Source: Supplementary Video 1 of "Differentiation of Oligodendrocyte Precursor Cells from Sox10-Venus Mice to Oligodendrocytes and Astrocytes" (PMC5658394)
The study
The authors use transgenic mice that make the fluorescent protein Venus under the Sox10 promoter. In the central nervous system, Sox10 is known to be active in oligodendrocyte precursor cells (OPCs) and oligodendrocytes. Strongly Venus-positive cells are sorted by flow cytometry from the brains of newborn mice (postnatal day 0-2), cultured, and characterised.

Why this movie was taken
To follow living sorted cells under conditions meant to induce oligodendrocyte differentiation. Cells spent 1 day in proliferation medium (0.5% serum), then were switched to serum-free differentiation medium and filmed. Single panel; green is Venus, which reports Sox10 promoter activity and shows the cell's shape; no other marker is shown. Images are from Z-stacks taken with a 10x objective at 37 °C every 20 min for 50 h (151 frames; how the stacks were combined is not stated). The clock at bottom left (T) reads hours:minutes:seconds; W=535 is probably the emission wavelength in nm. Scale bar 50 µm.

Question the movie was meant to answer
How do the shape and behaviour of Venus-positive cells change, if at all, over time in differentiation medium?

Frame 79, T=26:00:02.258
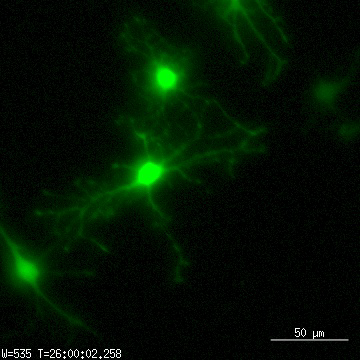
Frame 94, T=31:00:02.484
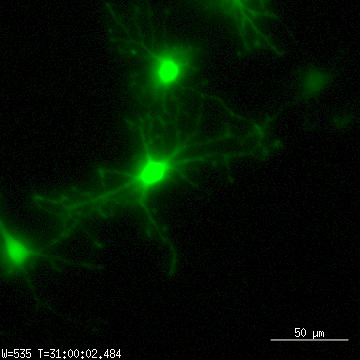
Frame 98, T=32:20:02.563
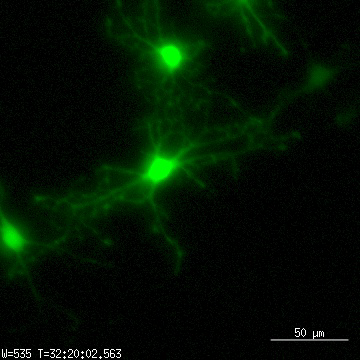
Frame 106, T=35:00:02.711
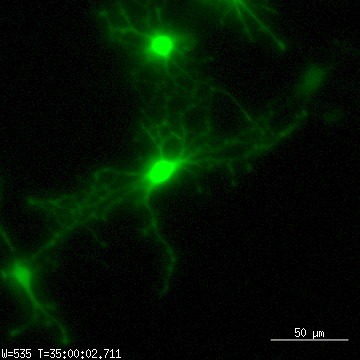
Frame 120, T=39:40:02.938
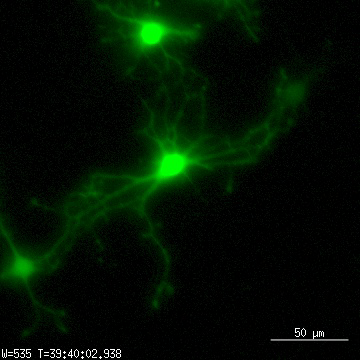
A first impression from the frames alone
Probable division preceded by a rapid soma jump of about 20 µm. Frames show an elongated soma leaving the field, then at frame 103 two bright pressed bodies about 20 µm from its last position, near where its processes had met. By frame 106 a spread cell with long processes stands there. The notes report a similar jump of about 18 µm along a process before division in the study's other recording. Outer radial glia are known to translocate the soma quickly before mitosis. Inference: these Sox10-lineage cells may share a mitotic somal translocation, and two similar distances make it worth testing. The jump itself was not seen continuously here.

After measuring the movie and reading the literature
Some dividing glial precursors lurch before they split
In two recordings of cultured mouse Sox10-positive precursors, 2 of 5 dividing cells shifted their cell body by about a cell diameter within 20 minutes as they rounded up to divide, while the other three moved 3 to 9 µm, and the cause was not identified.

The test my first explanation needed came out against it, so I begin there. I had proposed that a precursor entering mitosis is pulled towards the middle of its own processes. Measured in the four divisions seen whole, the process footprint lies in the direction of the jump in only one; in the other three it lies the other way. Neighbouring processes overlap, so the measure is rough, but the idea is not supported as a rule.

The observation itself stands. In the main movie a precursor creeps out of the field at lower left. In frame 102 only its rim remains at the edge; twenty minutes later the rim is gone and two pressed bright bodies lie about 22 µm lower, on the node of the cell's own processes. A spread cell follows. The mother was mostly off-field, so her identity with the dividing pair is likely but not certain.

The second movie holds four divisions in full view. The body moves 18, 8.6, 4.4 and 3.0 µm in the interval in which it rounds. The first is plain: the sphere barely overlaps the former soma, and neighbours stay fixed. The first two are the largest of 1,271 tracked steps. With linking limits removed, the remaining steps over 6 µm are daughters separating or touching cells merging and parting; no clearly non-dividing single soma exceeds 6 µm. The steps come from few cells, so this is a comparison within two recordings, not a population estimate.

The count is therefore two of five divisions with a shift over 10 µm, one of those only partly seen, and three of five over 6 µm. A mitosis-linked shift exists in some of these cells. A stereotyped 'jump and divide', as reported for human outer radial glia, is not shown: three cells move less than 10 µm, and direction relative to earlier drift is mixed. I favour uneven rounding, in which the processes that stay attached decide where the body goes, at about even odds. That cause is untested: nothing marks nucleus, actin or adhesion, and the 20-minute interval hides the order of events.

The paper states only that some cells divide. Its division figure matches frames 99-104 of the second movie, one of the small-shift cases. Its other opened figures show fixed cells. Nearest in print is the radial glia work; I also recall human pre-OPC translocation but could not open it. What is left is a small, inconsistent new case of a known kind. Faster imaging with a nuclear marker over many divisions, with and without ROCK inhibition, would decide it.

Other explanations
1. A mitotic somal translocation like that of outer radial glia (about 20%, possibly in a subset of cells). For: fast shift along a process just before division in 2 of 5. Against: 3 of 5 move under 10 µm; direction relative to prior drift is mixed (cosine A 0.85, B 0.0, C -0.8, D 0.34; main reversed). The needed test, Rho-ROCK or myosin II inhibition with a nuclear marker, cannot be run here.
2. Ordinary saltatory OPC migration coinciding with division (about 15%). For: quoted OPC maximum 120-140 µm/h in PMC3648797 would allow 40 µm in 20 min. Against: no clearly non-dividing soma passed 6 µm in over 1,700 steps. Many steps come from the same dozen or so cells, so they are not independent.
3. Main movie only: a different rounded cell entered from off-field (about 10-15%). For: the mother was mostly outside the field; the uncropped field is not available. Against: her edge glow vanishes in the frame the pair appears, on her process node, and a daughter takes over processes on the same lines.
4. Stage shift, splice or outline change: excluded for A (neighbours fixed; no exact repeats; IoU). Outline change could account for much of B and D.
5. Death at frame 103: unlikely, as a spread cell follows. A later event there, frames 142-151, does look like death or lysis.

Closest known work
Nearest opened: PMC7467727 (passages): human outer radial glia, in tissue and dissociated culture, 'jump and divide' along the primary fibre; myosin II and Rho-ROCK needed (citing Ostrem 2014; Hansen 2010 for first description). Same: fast body shift along a process just before division, also on a dish. Differs: human radial glia, a defining behaviour said to be unique to oRGs; here mouse Sox10-Venus cells, large in 2 of 5. What is left as new: only the observation, with its size and inconsistency, in this mouse lineage.
Huang et al. 2020 (Cell), human pre-OPCs with mitotic somal translocation: recalled, never opened, not found; a guessed id was not in the collection. If correct it narrows the novelty further.
PMC3648797 (opened): saltatory soma movement of migrating OPCs; passages read do not treat division.
PMC4910015 (opened): HeLa edge retraction during rounding predicts the spindle axis; no large soma shift in the passages read.
PMC4696517 (opened): confined MDCK cells move out to divide and daughters return; vertical and confined.
PMC9106588 (abstract opening only): CDK1-driven adhesion loss at mitotic entry.
PMC6104045 (opened): OPC asymmetric division; its time-lapse passages concern NG2 trafficking.

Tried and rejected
Recentring on the process footprint: matched in 1 of 4 at three thresholds, so withdrawn as the mechanism. A fixed jump programme: rejected by 3 of 5 divisions under 10 µm. Constant direction relative to prior drift: mixed. Repeated frames, stage jumps and outline change: rejected for A; outline change not rejected for B and D. Missed large ordinary steps: re-linked without limits, none found in single non-dividing somas. The touching top pair of the second movie (frames 27-29 meeting, 110-112 parting) was not counted as a division; two somas are seen to come together, and no rounding is seen on parting. 'About 20 µm' in the main movie is a lower bound.

